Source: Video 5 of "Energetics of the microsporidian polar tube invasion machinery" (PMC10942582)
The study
Microsporidia are intracellular parasites whose spores hold a coiled, roughly 100 nm wide polar tube, which is ejected on germination and used to pass the infectious cargo into a host cell. The authors combine serial block-face electron microscopy, light microscopy of germinating spores and hydrodynamic modelling to compare possible mechanisms of tube ejection.

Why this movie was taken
It belongs to experiments in which purified Anncaliia algerae spores are triggered to germinate in buffers of different viscosity. Here the germination buffer (glycine-NaOH pH 9.0, 100 mM KCl) contains 4% methylcellulose, the highest concentration used (about 1.16 Pa-s, against 0.00067 Pa-s without it); a companion movie shows 0%. Spores were dried on a coverslip, buffer was added and imaging began immediately at 37 °C. Transmitted light (63x DIC objective), no fluorescent marker, single panel. The printed clock runs from 0.01 to 2.28 s over 69 frames, about 0.03 s apart. Scale bar 5 µm.

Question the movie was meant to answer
How does polar tube ejection proceed over time, in length and speed, when the surrounding fluid is very viscous?

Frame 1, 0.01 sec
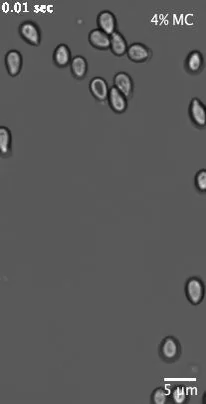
These are dormant-looking *Anncaliia algerae* spores, each a tough-walled ovoid about 4 µm long whose refractile contents make it bright in transmitted light. From other work, each wall encloses a polar tube coiled around the sporoplasm, with an anchoring disc at the apex and a posterior vacuole behind. On germination, pressure is thought to build osmotically until the thinner apical wall gives way; the tube then shoots out, probably turning inside out so that new tube emerges at the tip, and the sporoplasm with its nucleus travels through it. Normally the tube becomes many times longer than the spore within about a second or two.

The alkaline, potassium-containing buffer supplies the trigger. Methylcellulose makes the outside fluid over a thousand times more viscous, testing whether drag on the advancing tube limits its speed or length, or whether most energy is dissipated elsewhere, such as inside the tube and spore.

At 0.01 s no spore shows an extended tube. Nearly all are bright inside, consistent with packed contents. One spore beside the central pair has a dark interior ringed by a bright rim; it may have begun germinating or already emptied, but a different focal plane or orientation could also explain it.

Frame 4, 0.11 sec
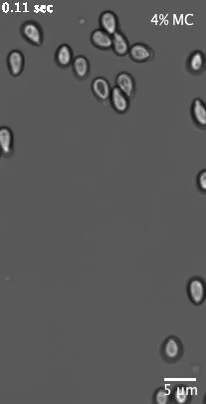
The spores remain ungerminated through the first 0.11 s: none has put out a tube, and their outlines are unchanged. Their refractile interiors brighten slightly, by about 13%, but all the bright spores do so together, so this is more likely focus than a step in germination. They also shift together by about 0.3 µm while keeping their spacing, so this is drift of the whole field rather than recoil from a firing spore.

The lull says nothing yet about viscous drag, which can act on a tube only once it emerges. Any steps that precede firing, such as water entry and pressure build-up behind the intact wall, could be under way without visibly changing the spore, and each spore probably reaches its threshold at its own time.

The dark-centred spore also keeps its appearance, with the same faint material near one end. That makes ongoing rapid discharge less likely. It may have emptied before recording began, but without a visible tube, focus or orientation remains possible.

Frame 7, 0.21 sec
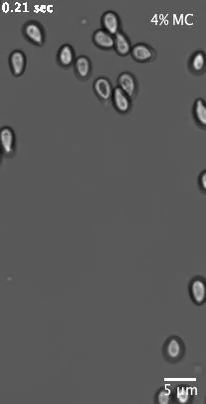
The spores are still holding their tubes inside: by 0.21 s no wall has visibly opened, and the bright interiors keep their shape and contrast. Several spores taper toward one end, but those ends have not changed since the start, so the taper reflects spore shape or tilt rather than an emerging tube. All the spores continue their slow shared drift, about 0.3 µm in this 0.1 s.

Once a tube starts to emerge it should lengthen detectably within a few frames, unless the viscous fluid slows it greatly. The unchanged spores are therefore most simply read as not yet fired, with the pressure build-up thought to precede rupture either incomplete or not yet under way. The dark-centred spore and the faint material at its end are also stable, which fits an already emptied shell, though that remains unproven.

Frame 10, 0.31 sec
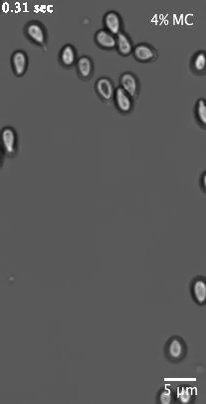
One spore has now begun to germinate: the isolated spore at the edge of the group is putting out its polar tube from its narrow end, which must therefore be the apex. That end sharpens to a fine point by 0.28 s, and by 0.31 s it carries a thin process about 1 µm long, in line with the spore's long axis. Its neighbours share the drift but grow no such process, so this is real extension.

The apical wall has probably just given way, with internal pressure driving the first tube out, presumably by eversion. The spore body stays bright and has not visibly shrunk or recoiled, as expected when only a small fraction of the tube has left and the contents remain inside.

Growth of roughly 0.5 µm per frame implies 10–20 µm/s, slower than the 100 µm/s or more reported for this species. That need not be viscous drag: this is only the start, and tube out of focus would be missed.

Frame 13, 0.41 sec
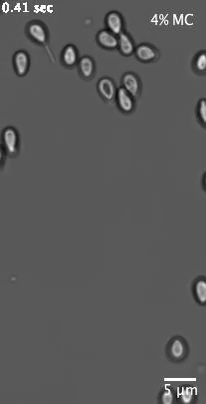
The germinating spore keeps driving its polar tube outward at a nearly constant pace: it lengthens from about 1 µm to roughly 3.5 µm in 0.1 s, gaining about 0.7 µm per frame after allowing for drift. That is 20–25 µm/s, so the slow speed seen at onset persists, with neither a burst nor a clear slowdown as the tube more than triples in length.

If the tube everts, the part already out stays still relative to the fluid and new tube is added only at the tip, so drag along the outside need not rise with length. The steady pace fits that, but the stretch is too short to rule out a whole tube sliding forward. The tube is straight and nearly in line with the spore, which barely recoils.

The spore body stays bright, so there is no visible sign of the sporoplasm leaving. No other spore has fired, and the dark-centred one is unchanged, underlining how asynchronous germination is.

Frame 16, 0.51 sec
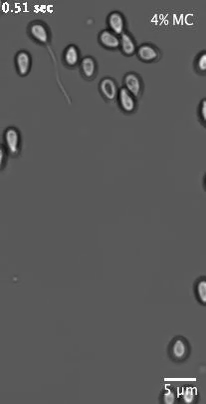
The germinating spore is now ejecting its polar tube much faster: the tube grows from about 3.5 to 10 µm in 0.1 s, averaging some 65 µm/s, roughly three times the earlier rate. Extension is modest at first, fastest around 0.44–0.48 s at perhaps 90–100 µm/s, and still brisk at the end. The faint tip at 0.44 s may have been partly out of focus, so the peak is approximate.

The steady early pace was therefore only a slow start. Acceleration while the tube lengthens in this thick fluid argues against external drag that rises with total length setting the speed, though higher driving pressure could mask it.

The tube bends near where its tip lay at 0.41 s, and both bends then stay in place while the end beyond them grows. That favours eversion at the tip over a whole tube sliding forward, which would carry its bends along. The spore body remains bright, so no cargo exit is visible, and no other spore has fired.

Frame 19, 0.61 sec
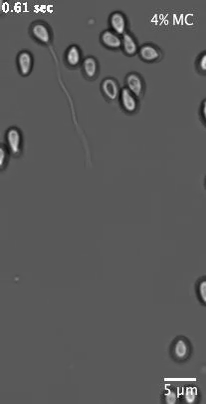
The germinating spore is still ejecting its polar tube, now at close to full speed: the tube doubles from about 10 to 20–21 µm in 0.1 s, averaging roughly 105 µm/s against 65 µm/s in the previous interval. Advance is uneven, about 80 µm/s at first, perhaps 150 µm/s up to 0.58 s, then about 85 µm/s. The newest stretch is faint and probably out of focus, so these peaks are approximate.

The tube has thus reached the speed range reported for this species despite the methylcellulose. Whatever limits ejection, external viscosity has not held this spore to its slow initial pace.

The older bends keep their shape and distance from the spore, and new ones form close to where the tip had just been. This strengthens the case for eversion at the tip, with the laid-down tube held nearly still by the thick fluid. The spore body stays bright up to 0.58 s, then dims by roughly a tenth at 0.61 s while its neighbours do not. That could be a first sign of dense contents leaving or water entering, but a single step is weak evidence. The neighbours have not fired.

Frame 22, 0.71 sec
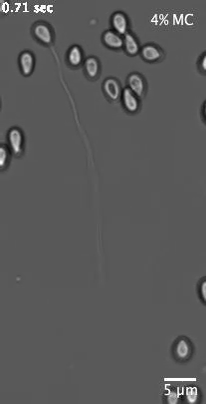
The germinating spore is now ejecting its polar tube at its fastest pace yet: the tube nearly doubles from about 20 to 38 µm in 0.1 s, averaging some 180 µm/s. Its tip advances at about 185 µm/s at first, perhaps 250 µm/s up to 0.68 s, then nearer 115 µm/s. That last drop could be the start of deceleration, but the far part of the tube is faint and out of focus, so the tip position is uncertain.

Speed has therefore kept climbing while the length rose tenfold from 0.41 s, which makes a drag that grows with the whole exposed tube an unlikely limit here. The older bends drift only with the spores as nearly 20 µm of new tube appears beyond them, as expected if everting tube is added at the tip.

The spore itself is losing refractility: its interior dims by about 20% in this interval, and nearly 30% since 0.58 s, while its unfired neighbours stay level, so this is not a focus shift of the whole field. Much of the coiled tube has probably left, and water entering or sporoplasm starting into the tube would add to the dimming. In other work, sporoplasm transport begins at about half extension (PMC10381864), but the movie does not show what is leaving. No neighbour has fired.

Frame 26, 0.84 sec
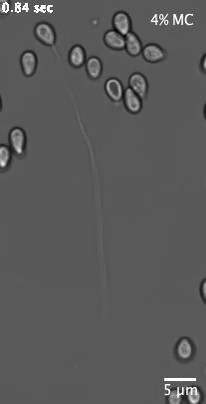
The germinating spore is still lengthening its polar tube at first, then seems to slow: the visible tube grows from about 38 to 46 µm by 0.78 s, at roughly 150–180 µm/s and then nearer 70–80 µm/s. This fits the drop suspected in the last note. Falling driving pressure or rising resistance inside the longer tube could slow it, as could the thick fluid; this movie alone cannot separate them.

After 0.78 s the tip cannot be followed reliably. Its visible end recedes about 2 µm, and a gap opens in the tube near the spore, just as every spore changes contrast together, so a focus shift is more likely than retraction or breakage. About 46 µm is therefore a minimum length, and an arrest is unproven.

The older bends still visible hold their position relative to the spores. The germinating spore's interior keeps dimming, to about 40% of its pre-firing brightness against about 70% in its unfired neighbours. The focus shift explains the shared part; the extra loss began before that shift and fits tube and other dense contents leaving, or water entering, though it does not show that the sporoplasm has gone.

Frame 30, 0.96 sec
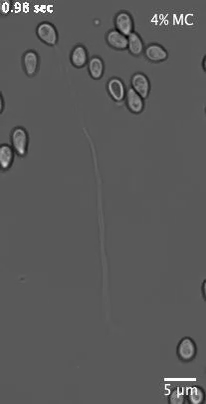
The germinating spore's polar tube shows no clear further extension. Its traceable length stays near 44 µm, or about 46 µm including a faint hooked trace at the far end. That is no longer than at 0.78 s, after a stretch of growth at about 180 µm/s. Ejection has probably slowed sharply or paused, although new tube could still be emerging out of focus beyond that hook. In other work, extension in this species is followed by a static phase before the sporoplasm appears at the tip (PMC10381864).

The middle of the tube keeps its shape and moves only with the drifting spores, showing neither retraction nor recoil. The first 13 µm or so beyond the spore has nearly vanished, but faint traces still bridge it and the spores also change contrast, so defocus explains this better than breakage.

The spore's interior has dimmed to about a fifth of its pre-firing brightness, while its unfired neighbours, changing with focus, keep about half. The germinating spore has therefore lost refractility of its own, probably through ejected tube and water entry and perhaps some sporoplasm entering the tube. Its centre is still brighter than the surrounding fluid, unlike that of the dark-centred spore, so it does not yet look empty. No other spore fires.

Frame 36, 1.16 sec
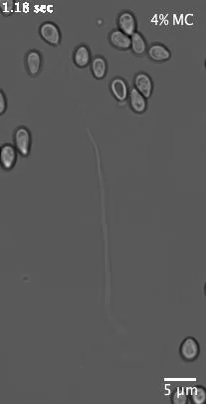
The germinating spore's polar tube has stopped lengthening as far as it can be followed: over 0.2 s the visible far end gains less than about 1 µm beyond the shared drift. At even the 70 µm/s last measured, it would have grown by some 14 µm. The faint hook is slightly clearer and keeps its place at the end of the tube, so it is a lasting bend rather than a passing trace. This strengthens the case for a pause or the end of ejection at about 46 µm, unless new tube continues out of focus past the hook.

The laid-down tube holds its curve without recoiling, as expected if the viscous fluid holds it in place or little tension remains. Its stretch near the spore is now almost invisible, probably still from defocus.

The hook's end looks faintly broadened, but this is too weak to call emerging sporoplasm. The spore's interior dims only a little further and its centre stays just brighter than the fluid, so most of its loss of refractility came during and just after fast ejection. No neighbour has fired.

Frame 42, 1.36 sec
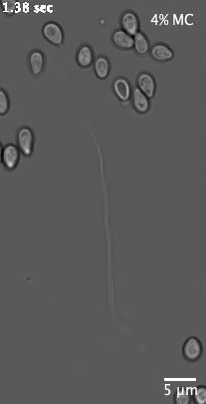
The germinating spore keeps its polar tube extended, with no resumption of fast ejection. Over another 0.2 s, the tube and its hook shift only about 0.4 µm along with all the spores, so the static phase has now lasted roughly half a second. The shaft neither shortens nor springs straight, which suggests that the everted tube holds its shape, with the thick fluid probably damping any movement.

At the end of the interval, a very faint patch lies about 3 µm beyond the hook. It could be more tube, either newly everted or simply drifting into focus, or the first cargo. Because it is barely above background, it does not yet overturn the apparent arrest, but it keeps 46 µm a minimum length.

Near the spore, a faint stretch of tube becomes visible again, supporting defocus over breakage. The spore's interior shows no clear emptying, and no neighbour has fired.

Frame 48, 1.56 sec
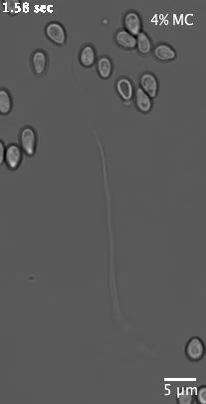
The germinating spore remains in the static phase: its polar tube is fully laid out and shows no fast ejection for another 0.2 s. The shaft moves about 0.5 µm, nearly all of it the drift shared by every spore. Its far end sits slightly further sideways, but that stretch is changing in sharpness, so a real movement is uncertain.

The faint patch beyond the hook persists throughout, without advancing or swelling clearly. A lasting structure there is more likely to be tube lying partly out of focus than a passing flicker, so the true length is probably several micrometres more than 46 µm. A small static mass of cargo cannot be excluded, but no rounded sporoplasm has appeared.

Faint tube is also easier to see close to the spore, again arguing against breakage. The spore's interior looks unchanged, so any cargo transit through the tube is not visible here. No neighbour has fired.

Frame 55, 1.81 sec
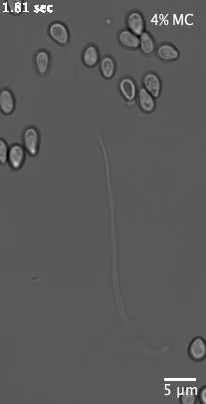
The germinating spore's polar tube now clearly continues past the hook: the faint patch has resolved into a thin, gently curved process about 5 µm long, separated from the hook by roughly 3 µm of barely visible tube. Its thin, curved form fits tube better than rounded cargo, and it raises the minimum length to about 54 µm, so 46 µm was not the true end.

Over this interval its visible far end gains about 2 µm beyond the shared drift, mostly by 1.74 s. That could be slow eversion at around 10 µm/s, far below the 180 µm/s peak, as driving pressure runs down or internal resistance rises. It could equally be existing tube coming into focus, since the stretch nearer the spore fades as the far end sharpens.

The shaft still holds its shape without recoil. The spore's interior looks unchanged, no sporoplasm has appeared at the tip, and no neighbour has fired.

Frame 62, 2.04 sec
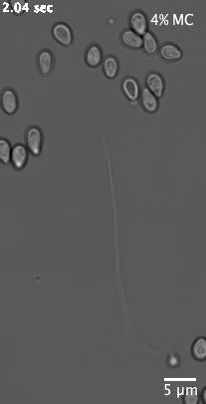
The germinating spore now appears to be delivering its cargo: a compact, bright body emerges at the far end of the polar tube and swells there, most likely the sporoplasm re-expanding after squeezing through the narrow tube. From 1.81 to 1.94 s the tip holds still apart from shared drift and bears only a tiny knob, which weakens the case for continuing slow eversion. By 1.98 s a small body lies nearly 2 µm beyond that knob; by 2.04 s it is brighter and roughly 1.5 µm across, and has barely moved further.

Its place at the tip and its growth over three frames favour cargo over debris drifting into focus. The body appears about 1.7 s after the tube emerged, following a long static phase, so passage evidently succeeds despite the viscous medium.

The spore changes at the same moment. Its interior, steady through the static phase, darkens from 1.98 s to the level of the fluid by 2.04 s, leaving a bright rim, and the spore starts to move toward its tube, by about 0.2 µm. Neighbours show neither change, so this is not focus of the whole field; the last of the dense contents has probably left the shell. Parts of the tube also lose about half their contrast by 2.04 s, as expected if they are emptying. No neighbour has fired.

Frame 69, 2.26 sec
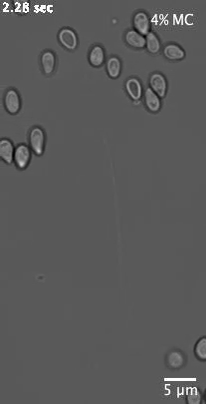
The germinating spore has almost certainly delivered its sporoplasm: the body at the tube tip expands into a smooth, rounded mass, growing from about 1.5 to 2.4 µm across by 2.28 s. Most growth occurs by 2.14 s, then it levels off. Apart from shared drift it stays where it emerged, which strengthens the case for cargo over debris. It dims as it rounds up, perhaps because the contents become less compressed or more hydrated.

The tube loses most of its contrast by 2.08 s, just as the cargo swells, which is probably the tube emptying: in another microsporidian, empty tubes are narrower than cargo-filled ones (PMC10931468). The spore is now a dark-centred shell with a bright rim, while its neighbours are unchanged. This resemblance makes it likely that the spore that was dark-centred from the start had already germinated.

The emptied spore also moves about 0.9 µm along its long axis toward its tube, fastest at 2.04–2.11 s, while the farther shaft and the cargo stay nearly still. This fits shortening of the stretch of tube near the spore; in earlier work the tube shortens once the sporoplasm is released (PMC10468886). For this one spore, a fluid over a thousand times more viscous prevented neither ejection beyond 50 µm, peaking at 200 µm/s or more, nor apparent cargo delivery.

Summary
Each *Anncaliia algerae* spore stores a coiled polar tube behind a tough wall. When germination is triggered, internal pressure is thought to burst the apex and evert the tube, making a channel for the sporoplasm. Only one visible spore fired here.

Its tube emerged at 0.28–0.31 s and grew at 20–25 µm/s to 3.5 µm by 0.41 s. It then accelerated, reaching 10 µm at 0.51 s, 20 µm at 0.61 s and 38 µm at 0.71 s. Older bends stayed in place while new tube appeared beyond them, which favours eversion at the tip. From 0.61 s the spore itself dimmed while its neighbours did not, so dense contents were leaving or water was entering. Fast extension ended around 0.78 s, at 46 µm or more. The tube then lay nearly still; by 1.81 s it could be traced to about 54 µm, through late slow growth or better focus.

At 1.98–2.04 s a body appeared at the tip and swelled to about 2.4 µm by 2.28 s, most likely the sporoplasm. Meanwhile the tube lost contrast, and the spore became a dark-centred shell and moved about 1.1 µm toward its tube. The neighbours did not fire.

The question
The movie answers this partly. Ejection in 4% methylcellulose started slowly, accelerated to about 180 µm/s averaged over 0.61–0.71 s (perhaps 250 µm/s briefly), then slowed sharply. Frames from 0.31 to 0.78 s show this best. The tube exceeded 50 µm and apparently delivered cargo, seen at 1.98–2.28 s. High external viscosity therefore did not prevent fast or long ejection, and speed rose with length, contrary to drag on the whole exposed tube being limiting.

The one spore in the companion 0% movie runs the same course: a slow start lasting about 0.1 s, a peak of roughly 300–350 µm/s, a tube of about 50 µm, and cargo about 1.4 s after emergence against 1.7 s here. The viscous spore was slower to reach full speed and somewhat slower at its peak, but one spore in each condition cannot show whether viscosity is the cause. Final length and stopping time here are uncertain, because parts of the tube were out of focus.

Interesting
1. Ejection began slowly, then sped up about eightfold. The apical opening may widen, or pressure may still be building. The 0% spore also starts slowly, so the thick fluid is not needed for this, though it may prolong it. I am fairly sure of the acceleration, not its cause. Faster imaging across many spores, with osmotic pressure varied, would test this.

2. The spore lost brightness in two steps: one during fast ejection, and a final one as cargo appeared at the tip more than a second later, when the tube also faded. The first may report tube leaving and water entering, the second the last of the contents leaving. I am fairly sure of both steps, because neighbours stayed level at 0.58–0.71 s and after 1.94 s, but not of what left in each. Labelling nuclei and membranes, with imaging at several focal planes, would time the transit.

3. As the cargo emerged, between 2.01 and 2.28 s, the fired spore moved about 1.1 µm toward its tube, having hardly moved during the static phase. The 0% spore makes a similar move at the same stage. Shortening of the tube after sporoplasm release, reported before in microsporidia (PMC10468886, PMC10931468), is the likely explanation, though the tube near the spore was too faint to see it shorten. Tracking marks along a labelled tube would test this.

